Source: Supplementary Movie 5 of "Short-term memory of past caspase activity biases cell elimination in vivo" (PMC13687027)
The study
The authors film the pupal notum, a single-layer epithelium on the back of the Drosophila thorax, and use live imaging and optogenetics to ask how effector caspase activity relates to whether a cell dies. Dying cells leave the layer by extrusion, closing their apical surface.

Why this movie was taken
It compares two matching regions, one on each side of the midline, in one notum about 20 h after pupal formation. Cells in the pnr-Gal4 domain express UAS-optoDronc::GFP, a Caspase-9 (Dronc) that clusters and is activated by blue light. The cyan/blue box received a mild blue pulse 1 h earlier; both the cyan and red boxes then received a pulse just before filming. Greyscale is E-cad::mKate, marking cell contours at the junctions; optoDronc is not shown. Red dots, added by the authors, mark dying cells inside the boxes only. Single panel, local z-projection, anterior left, posterior right. The printed clock runs from 2 to 120 min, about 2 min per frame. Scale bar 50 µm.

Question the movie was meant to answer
Where and when do cells die in the two boxes after the pulse, and does the earlier exposure make any difference?

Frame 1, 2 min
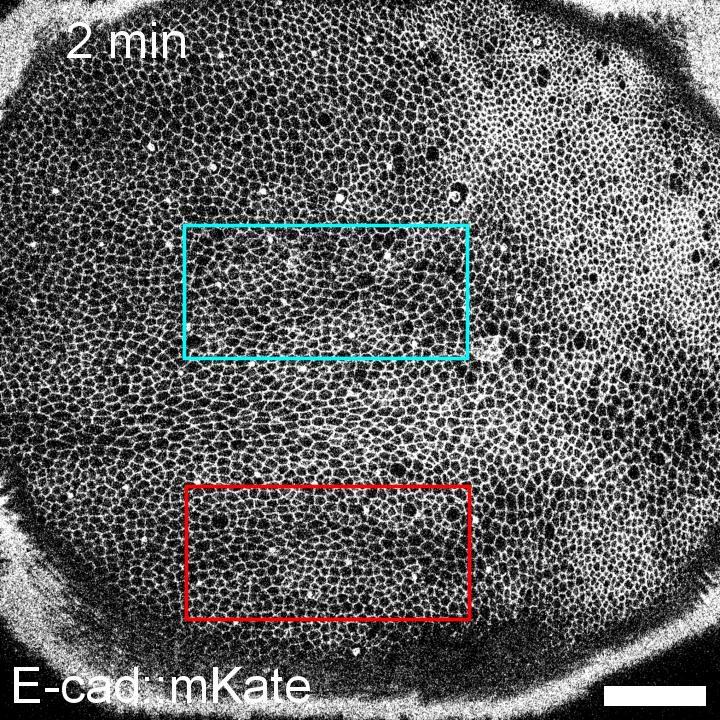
The pupal notum is a single sheet of epithelial cells joined at their apical sides by E-cadherin junctions, which carry tension between neighbours and keep the barrier sealed. The tissue normally loses some cells during this stage: effector caspases become active, the dying cell shrinks its apical surface, and its neighbours are drawn together so that the sheet closes without a gap. Here blue light clusters optoDronc, which should bring Caspase-9 molecules close enough to activate one another and then switch on the effector caspases. The experiment asks whether cells that met a mild pulse an hour earlier respond to a new pulse as naive cells across the midline do, or whether that history makes them more or less likely to die.

Two minutes in, the sheet is intact. E-cad::mKate outlines a continuous mesh through both regions, with no obvious cluster of collapsing cells and no death marked. The pre-exposed region shows no hole or obvious thinning, although earlier extrusions could have healed invisibly. Posterior cells have smaller, more crowded apices. Scattered larger, rounder cells are probably dividing or sensory-lineage cells. Caspase activity itself is not visible, so any activation must be inferred later, from closing apices.

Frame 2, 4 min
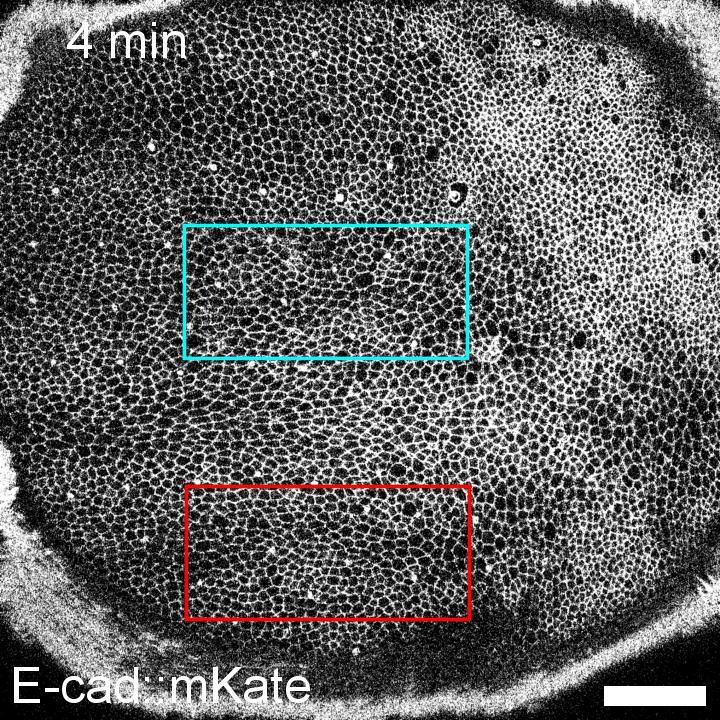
Neither region has visibly begun to lose cells four minutes in. E-cad::mKate still outlines a continuous network in both boxes, no death is marked, and the cells near the midline keep their elongated shapes, so the junctions are still holding the sheet under much the same mechanical balance. The clearest difference, at the anterior-lateral margin, is probably a change in which depth of the curved tissue the projection captures, not cell movement.

This quiet start does not mean the pulse failed. Clustered Dronc must first cleave effector caspases, and these must overcome inhibitors such as Diap1 before cutting enough targets to alter the cytoskeleton and adhesion. Apical closure is then a mechanical process that, in other work on the notum, takes tens of minutes. The cells may therefore already be signalling without showing it, and pre-exposed and naive cells cannot yet be told apart.

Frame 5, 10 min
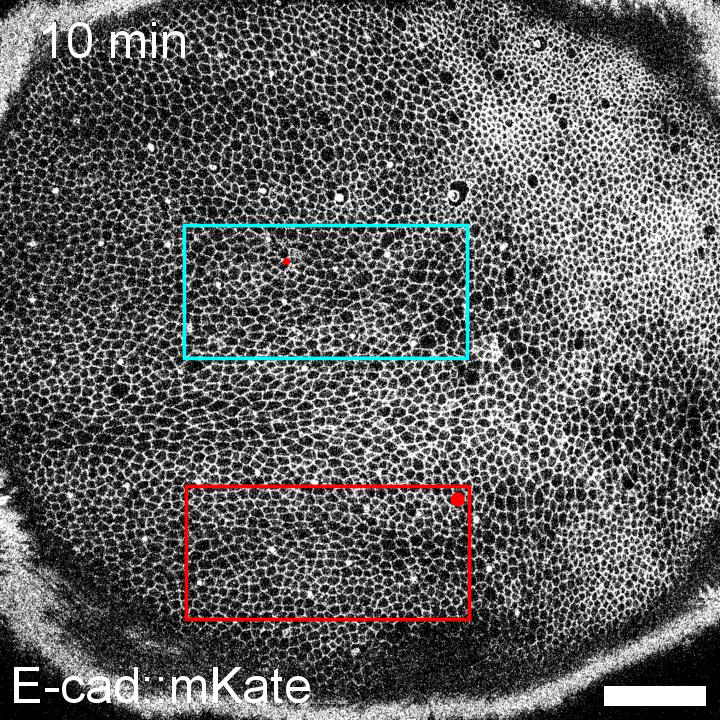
The first cells in both regions are now being lost. The naive region has a death marked at 8 min, at its posterior corner nearest the midline, and the pre-exposed region has one by 10 min, in its anterior half toward the lateral side. Around both sites the E-cad::mKate mesh stays continuous, so the neighbours are keeping the sheet sealed. The growing marker is the authors' annotation and says nothing about the cell's size.

Their timing leaves the cause open. One extrusion in the notum lasts about 30 min (PMC9233712), so these cells may have been committed beforehand, through the tissue's normal turnover or, in the pre-exposed region, the earlier pulse. Fast responders with high Dronc are equally possible: in another notum of this study lit once and globally, several deaths are also marked by 8 to 12 min, whereas an unlit notum marks none before 16 min. One death per side shows no effect of history yet.

Outside the boxes, an anterior cell near the midline has enlarged and rounded, probably entering mitosis.

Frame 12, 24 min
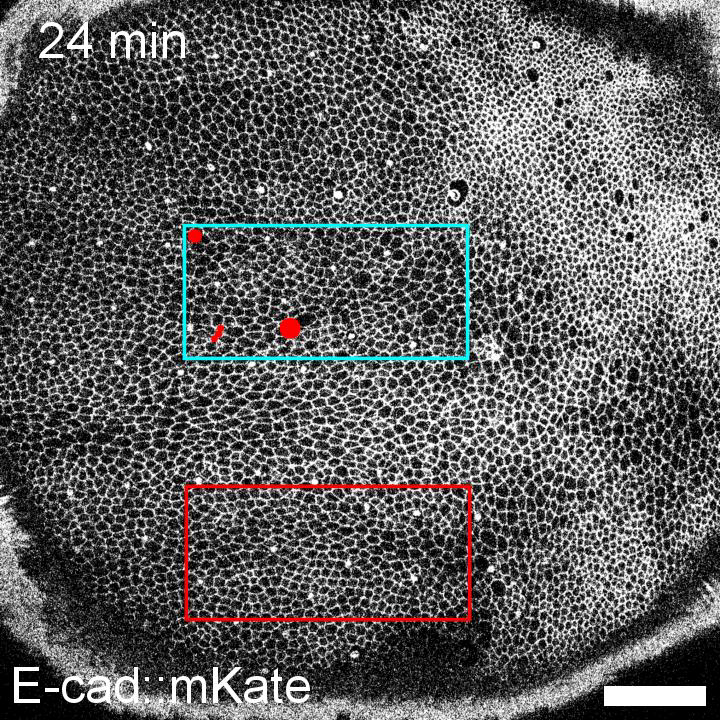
The pre-exposed region is now losing cells faster than the naive one. Eight more deaths are marked there between 12 and 24 min, making nine in total, whereas the naive region has none beyond its single early death. The markers fade after each event, so the few visible now understate the toll. The losses are scattered along the lateral edge, in the posterior half and toward the midline, and E-cad::mKate junctions stay continuous, so neighbours are sealing each gap.

This asymmetry is the first hint that history matters. The earlier pulse may have left cells closer to the death threshold, perhaps through residual caspase activity; alternatively, these are slow deaths from that pulse alone. Three of the newest deaths form one tight group near the anterior corner facing the midline, all marked from 24 min, where apices were already small two to four minutes earlier. Elsewhere, cells one or two diameters apart went 2 to 10 min apart. In other work, dying cells protect neighbours by activating ERK (reviewed in PMC10323232), but these cells were perhaps already committed.

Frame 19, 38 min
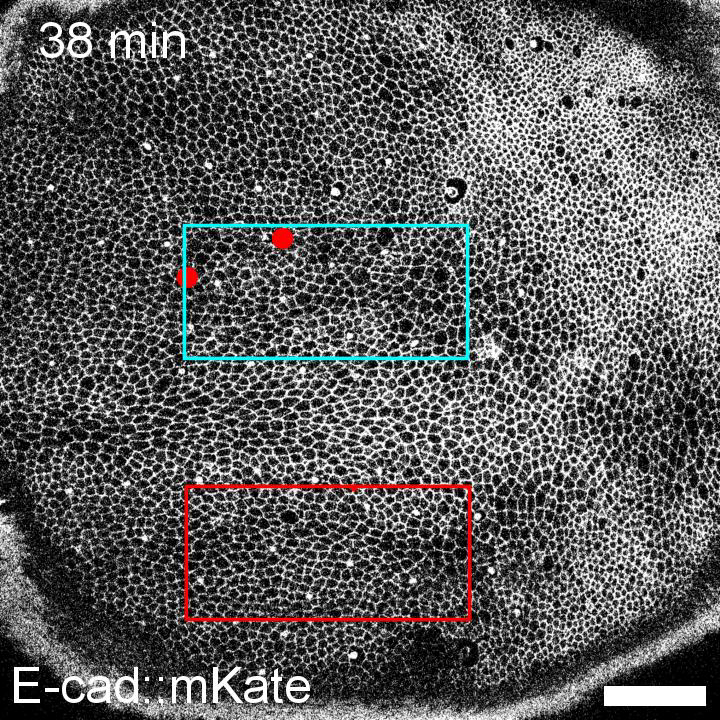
The pre-exposed region keeps losing cells, but the pace has eased, while the naive region has only just marked its second death. Three new extrusions are marked on the pre-exposed side, one from 26 min and two from 34 min, giving twelve in total. The second naive death appears at 38 min, at the edge nearest the midline.

These new pre-exposed losses all lie in the anterior half. Two cells only a few diameters apart went about eight minutes apart, so one death did not fully shield its vicinity, although the later cell may already have been committed. The E-cad::mKate mesh remains closed around the sites, so neighbours are absorbing the lost area.

By now naive cells have had time to respond, so their continued survival favours an effect of earlier exposure. It still cannot separate sensitisation to the second pulse from slow killing by the first. A cell within the naive region has abruptly swollen and rounded between 36 and 38 min, probably entering mitosis.

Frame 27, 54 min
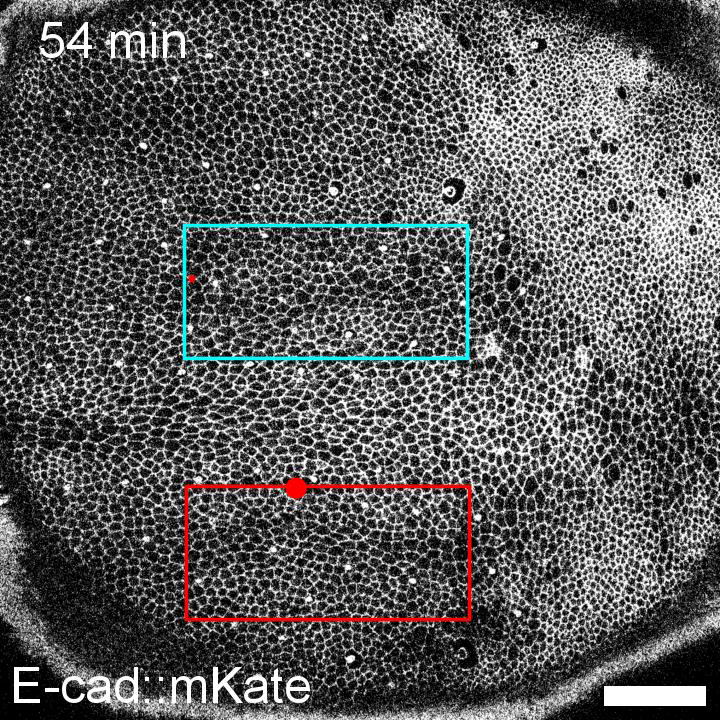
The pre-exposed region keeps losing cells faster than the naive one. It gains four marked deaths, bringing its total to sixteen: one in the anterior-lateral part and two neighbours near the midline, all by 44 min, then one just appearing at the anterior edge. The naive region gains only its third, from 50 min.

The adjacent pair went in step, so both cells were probably committed before either could protect the other. The newest death lies within about a cell of one marked from 34 min; any ERK protection there was absent, too late or has lapsed.

All three naive deaths lie along the midline-facing edge. The crowded midline is a known hot spot of elimination (PMC9233712, PMC12992536), and in an unlit notum of this study marked deaths lie almost entirely along the midline and posteriorly. These naive deaths may therefore be background turnover, whereas pre-exposed losses extend well into the lateral side. E-cad::mKate junctions remain continuous. The naive cell that swelled earlier stayed round until 52 min and is now narrowing, consistent with the start of division.

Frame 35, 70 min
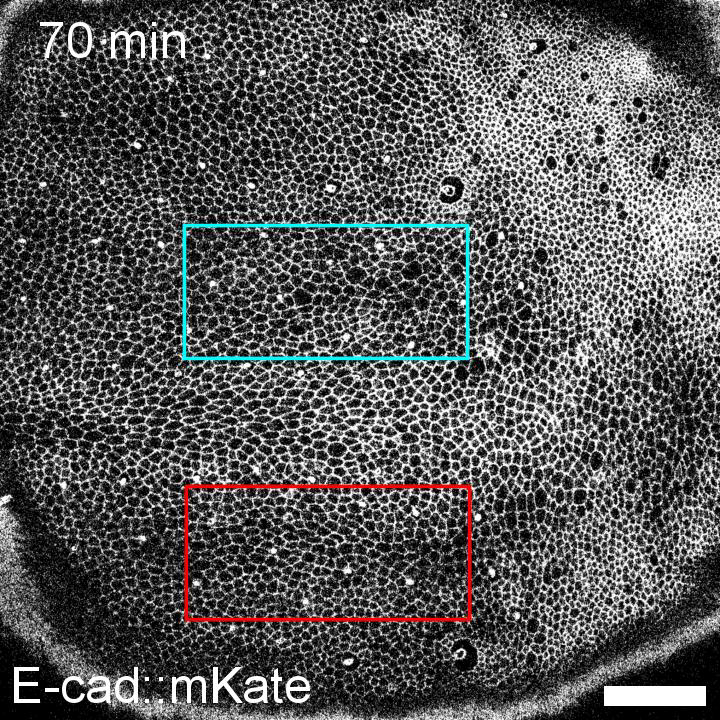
The burst of death in the pre-exposed region is subsiding. The anterior-edge cell marked at 54 min completes its event, and only one further cell is marked, from 56 to 64 min, beside the midline-facing edge. That makes seventeen losses, about half of them in the first 24 minutes. The naive region adds none and stays at three, so its cells are not simply responding later.

The decline probably means that the most sensitised cells have gone, while survivors have inactivated their caspases or been protected by ERK signalling from dying neighbours. Optogenetic clusters also usually disperse in the dark, so the drive itself may have ended. The last loss, near the midline, could be ordinary turnover.

At least three cells in the pre-exposed region have swollen since about 62 to 68 min, probably entering mitosis. Another large cell among them has been broad since at least 40 min, which is too long for ordinary mitotic rounding. Similar rounded cells elsewhere favour normal division timing over compensation for death. The E-cad::mKate mesh remains closed.

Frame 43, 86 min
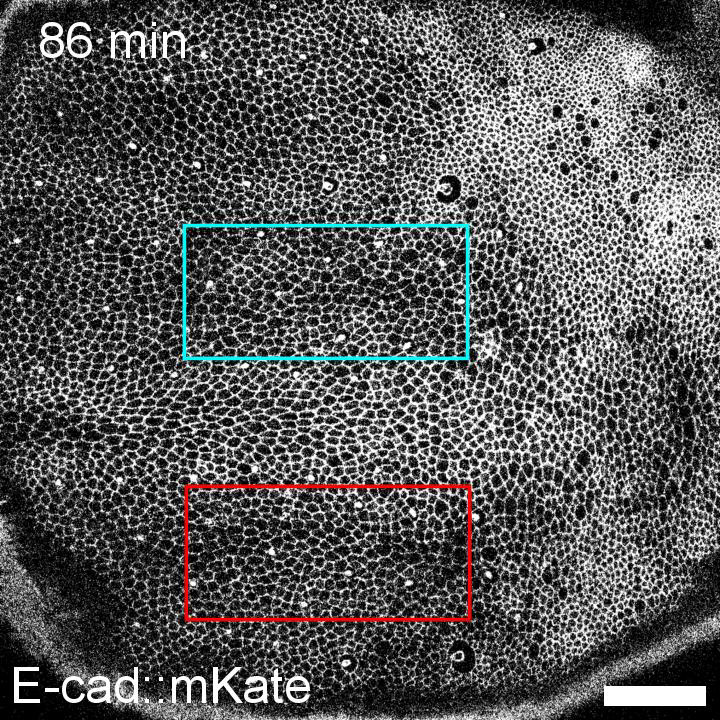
The pre-exposed region has fallen back to a trickle of death, and the naive region still shows no delayed wave. One pre-exposed cell is marked from 74 to 82 min, in the anterior corner nearest the midline, making eighteen losses; the naive region stays at three. Because the last two pre-exposed losses both lie toward the midline, they may be ordinary turnover.

The naive cells now supply a useful control. They are 70 to 86 min past their only pulse, about as long as the pre-exposed cells had waited after their first pulse when their burst occurred. If one pulse killed slowly, a burst should be appearing here. Its absence weakens that explanation and favours sensitisation, provided both pulses were similarly strong. In another notum of this study given one global mild pulse, deaths lateral to the midline also fall within the first hour, which fits a prompt response rather than a slow one.

Survivors keep the E-cad::mKate mesh closed and still cycle. One swollen pre-exposed cell divides in two at about 72 min and another at about 80 min, each with a new junction between the daughters.

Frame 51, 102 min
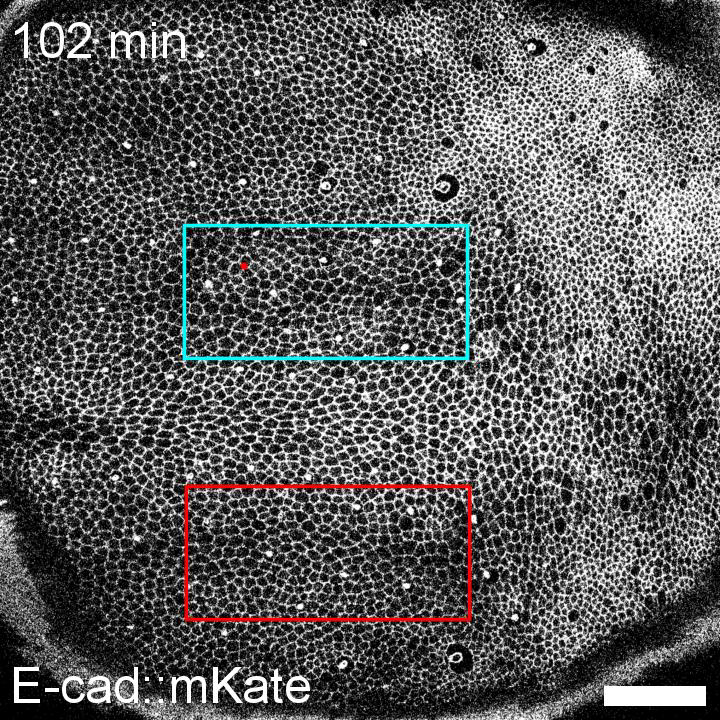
The pre-exposed region continues to lose cells only at a trickle, and the naive region still shows no delayed response. One pre-exposed cell is marked from 94 min, its marker shrinking by 102 min, bringing that side to nineteen losses against three. The E-cad::mKate mesh remains continuous around it, so its neighbours are keeping the sheet closed.

This cell lies in the anterior part, toward the lateral side, so the late losses are not confined to the midline-facing cells. It may be a slow responder whose caspase activity took longer to overcome Diap1. A single death could still be background turnover, although lateral deaths are rare in the unlit notum of this study.

The naive cells' survival now extends the control: at 94 to 102 min after their only pulse, they match the delay at which pre-exposed cells were still dying about 34 to 42 min into filming. That further favours sensitisation over slow killing by one pulse, again assuming comparable pulses and tissue on both sides.

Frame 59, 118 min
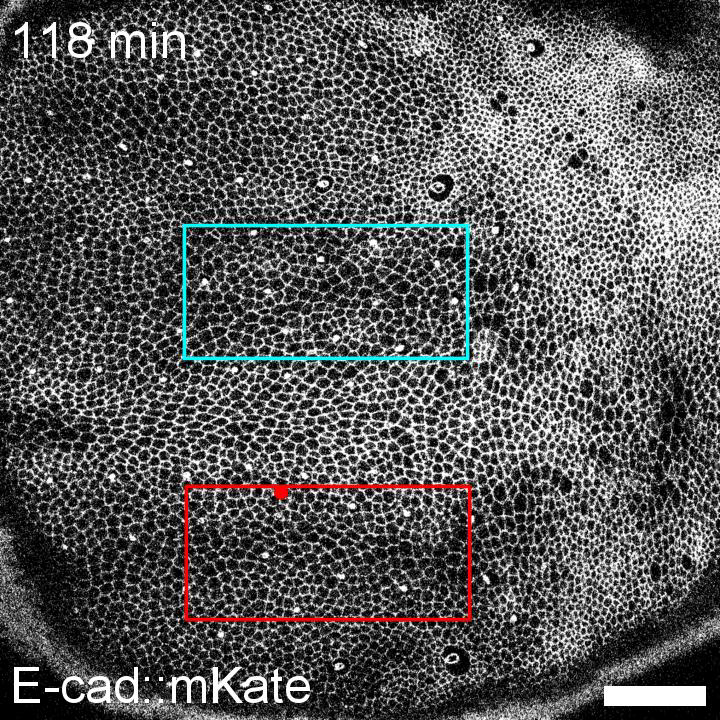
Death in both regions is now near background, and the naive region still shows no delayed burst. The pre-exposed region marks no new loss after the cell seen at 102 min. The naive region marks only its fourth, from 116 min, against nineteen. Like the other three, this cell lies along the midline-facing edge, which fits ordinary turnover better than a late response to light. E-cad::mKate junctions stay continuous around it.

The naive control now spans the whole burst. Between 62 and 118 min after their single pulse, naive cells lost one member, whereas pre-exposed cells at that delay from their first pulse lost seventeen. Slow killing by one pulse is therefore unlikely if doses were similar. The earlier, mostly survived exposure probably left cells nearer the death threshold, through lingering active caspase, residual Dronc clusters or lasting damage to caspase targets. Without a caspase reporter these cannot be separated, and this is one notum.

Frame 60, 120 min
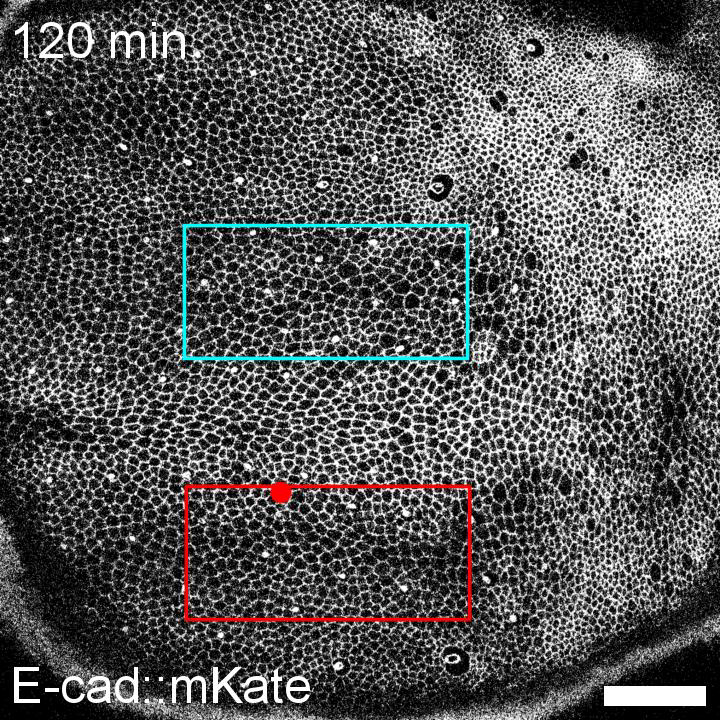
The sheet ends the movie intact, with the pre-exposed region quiet and the naive region still in the course of the loss marked from 116 min. That marker is still enlarging, so the closure of this site is not seen. No new cell is marked in these two minutes, and the totals stay at nineteen pre-exposed deaths against four naive ones. E-cad::mKate junctions remain continuous around the last naive site, at the midline-facing edge, and across the pre-exposed region, so survivors have absorbed the area lost earlier and kept the barrier.

Most pre-exposed cells have therefore lived through two Dronc pulses: about one in twenty died, against one in a hundred on the naive side. Earlier exposure seems to raise a cell's chance of dying without making death inevitable; survivors may have had less optoDronc, stronger restraint by Diap1 or protection from dying neighbours. The two pulses may simply have added up on caspase activity persisting from the first, which would itself be a form of memory. Side-to-side differences in expression or light dose remain possible, and swapping the treated side in other animals would test them.

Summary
The notum epithelium loses cells by shrinking their apices while neighbours close the E-cadherin junctions, so the sheet can lose cells without opening. Light-clustered Dronc should activate effector caspases, but cells die only if that activity exceeds restraints such as Diap1. The first marked deaths came at 8 min (naive) and by 10 min (pre-exposed), perhaps from cells already committed or responding fast. The two sides then diverged. The pre-exposed region had lost nine cells by 24 min, twelve by 38 min and sixteen by 54 min, then slowed to a trickle, reaching nineteen with its last death marked from 94 min. The naive region lost only four, marked from 8, 38, 50 and 116 min, with no delayed burst. E-cad::mKate junctions stayed continuous throughout, and about nineteen in twenty pre-exposed cells survived. Probably the first pulse left cells nearer the death threshold; the most sensitised died early, while survivors restrained or shut down their caspases.

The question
After the pulse, pre-exposed cells died nearly five times as often as naive ones, mostly within the first 54 min and across much of their region. The four naive deaths were spread over two hours along the midline-facing edge. The movie clearly shows this difference; the 24 and 54 min frames catch parts of the burst, but the toll needs the full sequence because markers fade. It answers only partly why. The naive region's quiet through 120 min argues against slow killing by one pulse, if doses matched. In another notum of the study, one global mild pulse did kill some lateral cells, nearly all within an hour, so the response to one pulse varies with dose or animal. One notum, without a caspase reporter, cannot separate lasting sensitisation from summed activity or side-to-side differences.

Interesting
First, naive deaths all lay along the midline-facing edge, whereas pre-exposed deaths reached the lateral side, many of them anteriorly. An unlit notum of the study loses cells almost only along the midline and posteriorly, so the naive deaths look like turnover. Earlier caspase activity may override the tissue's usual pattern of elimination, or optoDronc levels may vary. Confidence is moderate with four naive deaths. Mapping deaths against optoDronc::GFP and a caspase sensor, with sides swapped, would test this.

Second, some pre-exposed neighbours died together: a tight group of three marked from 24 min and a pair from 44 min. They may have been committed before ERK protection could act, or sensitisation may be locally clustered. The grouping is visible; its cause is uncertain. Testing whether deaths cluster beyond chance, alongside an ERK reporter, would help.

Third, pre-exposed cells that swelled from about 62 min divided, one at about 72 min and another at about 80 min. Cells surviving caspase activation may still cycle. Confidence is high for the divisions and low for prior caspase activity in these cells. A caspase sensor, following individual survivors, would test this.

